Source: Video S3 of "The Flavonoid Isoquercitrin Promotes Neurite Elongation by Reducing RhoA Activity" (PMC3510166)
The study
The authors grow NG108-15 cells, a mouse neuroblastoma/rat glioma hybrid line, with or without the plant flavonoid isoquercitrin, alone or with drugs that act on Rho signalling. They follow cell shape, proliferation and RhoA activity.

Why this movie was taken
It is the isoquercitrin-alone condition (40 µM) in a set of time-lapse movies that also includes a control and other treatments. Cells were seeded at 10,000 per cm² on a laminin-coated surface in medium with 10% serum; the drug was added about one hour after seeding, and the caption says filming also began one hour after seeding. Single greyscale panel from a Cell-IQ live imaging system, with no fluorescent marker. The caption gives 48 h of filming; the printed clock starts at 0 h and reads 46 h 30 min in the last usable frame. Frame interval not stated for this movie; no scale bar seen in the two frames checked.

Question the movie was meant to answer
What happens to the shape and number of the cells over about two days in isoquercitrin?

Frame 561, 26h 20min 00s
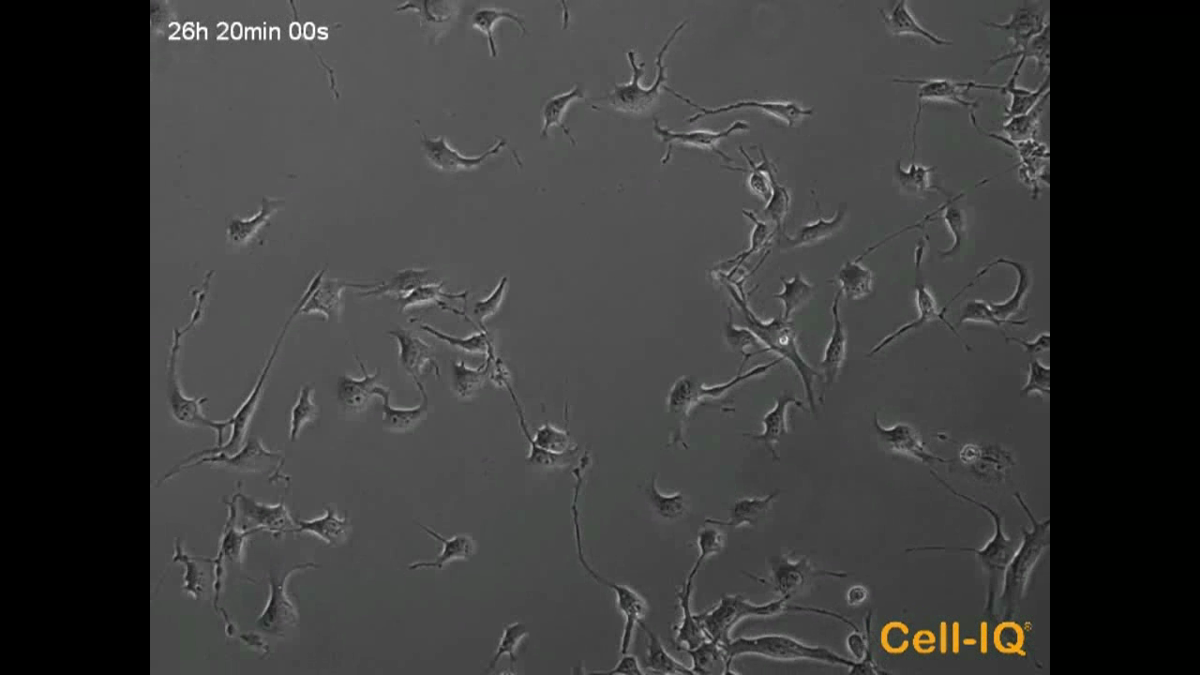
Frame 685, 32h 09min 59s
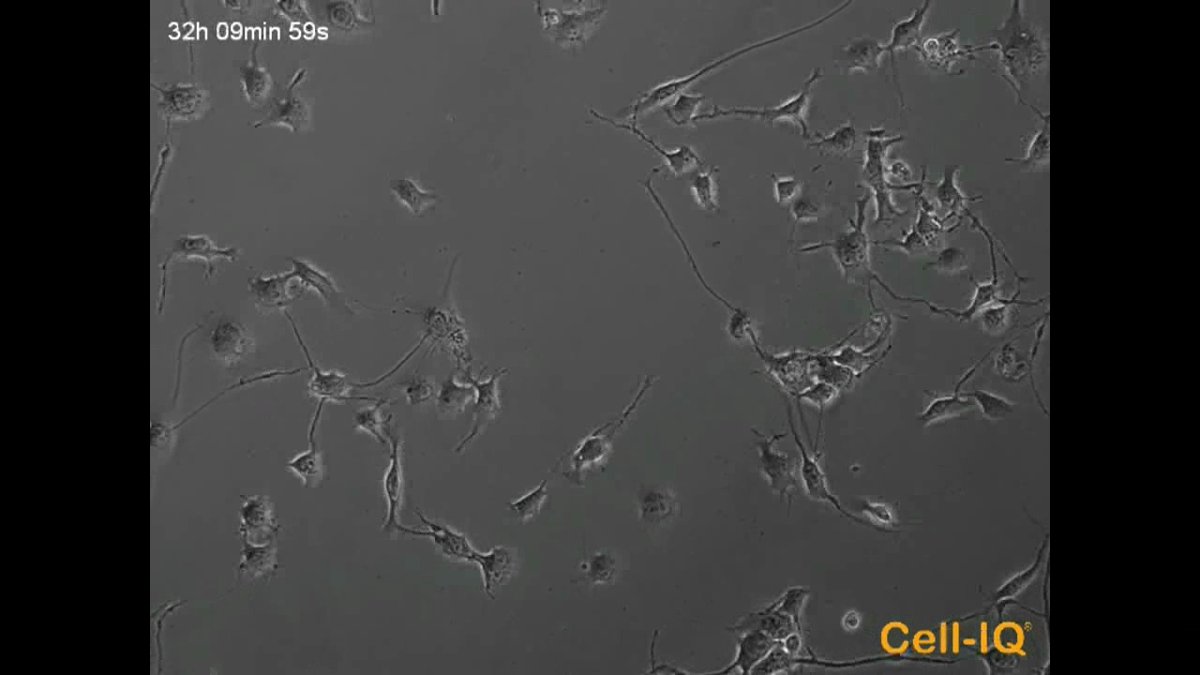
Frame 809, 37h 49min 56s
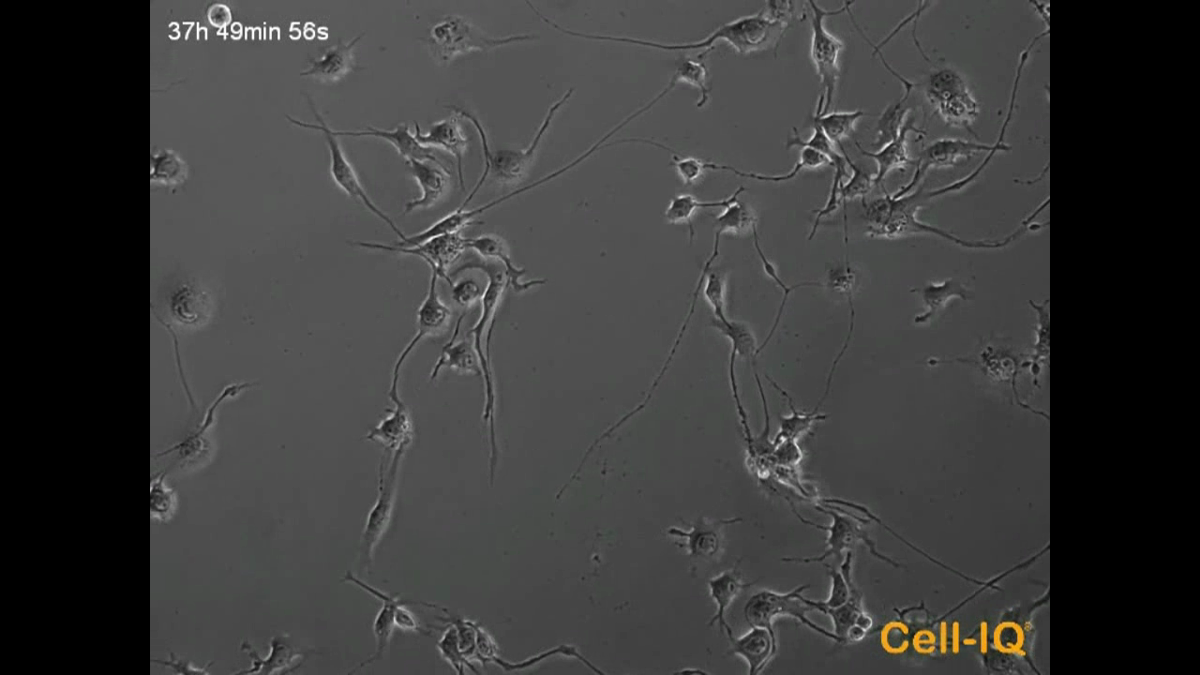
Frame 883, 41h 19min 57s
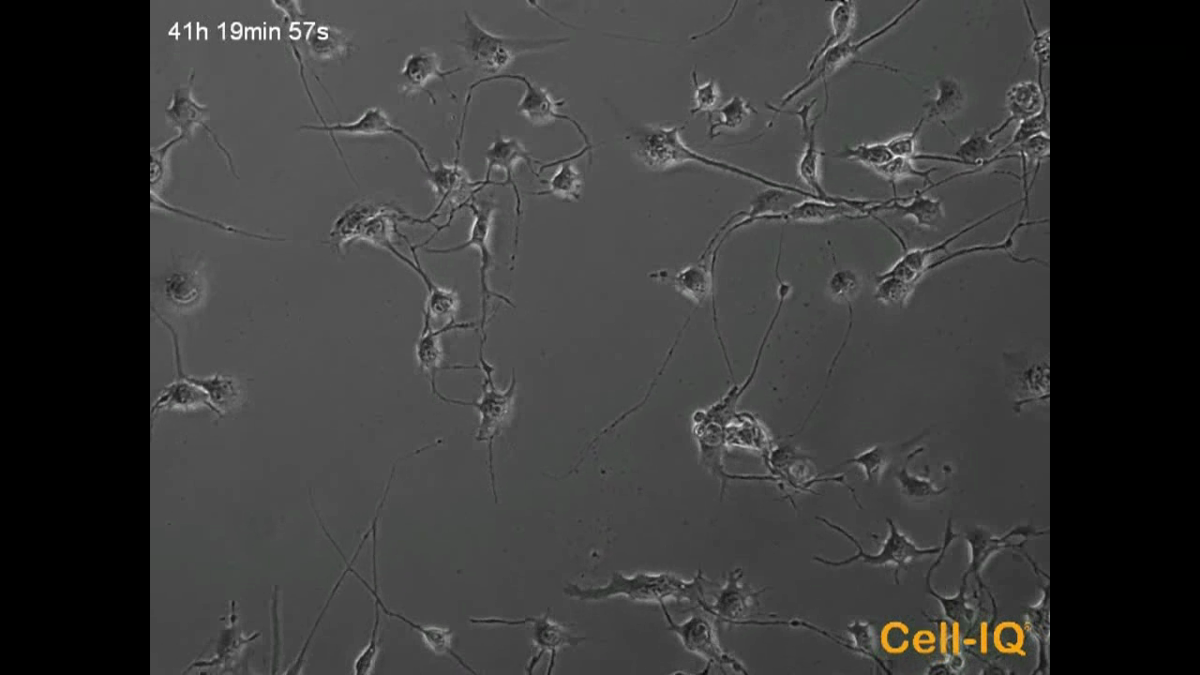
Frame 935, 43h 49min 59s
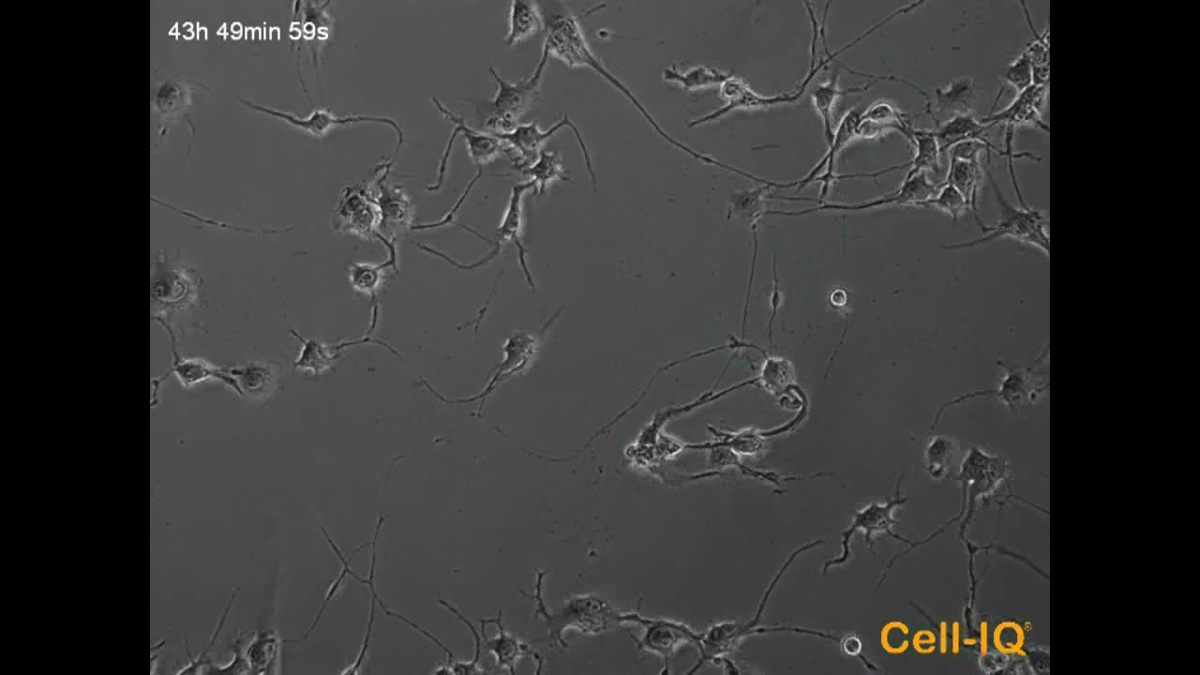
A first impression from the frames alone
Division seems to stop after about one doubling, well before the movie ends. Frames and notes: about 18 round cells became pairs between 3 h and 24 h. After that only one further probable division was seen, at 40 h 30 min. Eye counts went from about 38 to about 70 by 26 h 20 min, then to under 50, while long-process cells persisted. Inference: this fits a delayed arrest in which cells already committed to the cycle divide once and do not re-enter, better than an immediate block. The study's control field was noted to keep dividing, which argues against simple nutrient exhaustion. Caveats: one field, cells leave it, late knots could hide mitoses, and another isoquercitrin field was more crowded.

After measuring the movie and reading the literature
Clear cell divisions vanish after day one
In one filmed field of isoquercitrin-treated cells, about 16-18 clear divisions occur from hour 3 to hour 24 and none of 20 candidates in the next 22 hours is one, while untreated cells keep dividing; other isoquercitrin cultures from the same study still show division-like cells at 48 to 50 hours.

The claim that this drug makes cells divide once and then stop for good failed the test available to it. No daughters were followed, and other isoquercitrin cultures in the same paper still show division-like cells: one splitting at about 50 h in Video S6, and several bright doublets at 48 h in Fig. S3. What survives is narrower: in this one field, clear divisions disappear after the first day.

A dividing NG108-15 cell rounds into a bright ring for tens of minutes and then becomes two. I searched every time point for that ring and read the candidates as strips. From 3 to 24 h, about 16-18 of 32 candidates became two cells; after 24 h, 0 of 20 did. Two of those 20 were too brief to follow. The late 'probable division' at 40 h 30 min is a rounded cell beside a neighbour that already existed. Estimated cells rise to 74 at 26 h and end near 52. At the first-day rate about 19 more divisions were expected. Automatic candidate counts alone fall only by about half to two thirds; the zero rests on one unblinded reading of the strips.

In strips sampled from the control and Y-27632 movies, at least 12 of 44 and at least 15 of 47 late candidates become pairs, and both fields reach about 115-119 estimated cells. That argues against starvation, light damage, crowding or poor focus. With isoquercitrin plus Y-27632, about 5-6 clear pairs occur by about 23 h and none among 22 later candidates, but many of those cells are dying and the raw candidate rate rises, so this is weak support.

The best reading is an uneven slowing or pause in starting the next cycle. The cause, the cycle phase and the fate of daughters are untested, and an unusual field remains a serious rival: three positions were filmed per condition and only this isoquercitrin-alone one is available as a raw two-day movie.

The authors already report a 25% BrdU fall and lower cell-cycle gene expression. The time course is the only added part. Finishing the current cycle before daughters rest is known from glucose withdrawal (PMC10359942, search opening only), and rutin is reported to arrest neuroblastoma cells (PMC3891239, search opening only). Counting mitoses in all three positions per condition, following daughters, and washing the drug out at 24 h would decide it.

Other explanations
1. Strict arrest after one division per cell (the reader's reading): about 12% as a general effect. For: the timing and 0 of 20 late. Against: division-like cells at 48-50 h in other isoquercitrin cultures; no lineage followed.
2. Field sampling or a less healthy field: about 22%. For: one of three positions, falling soma estimates, other Q field crowded with doublets, dying cells in S5. Against: S5 also loses clear divisions, and some 50-75 estimated cells remain in the main field.
3. Starvation, light damage or crowding common to all wells: about 3%. Against: control and Y-27632 fields grow to about 115-119 estimated cells and still divide.
4. Detection artefact: about 3%. Against: steady brightness and texture; late mitoses found in the contrast movies. For: late knots, two unresolved rings.
5. G2 block or polyploidy as the mode of arrest: not separable from 1 or the main explanation here; no DNA marker.

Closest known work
PMC3510166 (source; the only paper opened, selected passages): same cells and drug, average BrdU fall and cell-cycle genes; left as new is only the time course in one field.
Not opened, search openings only: PMC10359942 (live imaging; after glucose withdrawal cells finish the current cycle and daughters often become quiescent; same timing logic, different trigger, lineages measured); PMC3891239 (rutin, G2/M arrest and apoptosis in LAN-5 neuroblastoma); PMC3759946 (polyphenols and G1 arrest in HCT116); PMC10861815 (CDKN3 knockdown, neurites and less proliferation in neuroblastoma). Six searches showed no time-resolved division count for isoquercitrin in NG108-15; this is a limited search.

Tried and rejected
40.5 h pair and 36.8 h rounding as mitoses: both are cells already separate. Raw ring counts as late division rates: strips show spiky rounded somata, debris and, in S5, dying cells. First full-resolution detector run returned nothing and was redone at half resolution. S8 as a further isoquercitrin test: overlay, contrast and compression prevent scoring. Not run: lineage tracking (10-min steps, fast cells, exits), the two brief rings at 28.0 and 30.3 h, blinded scoring, full reading of every control candidate.

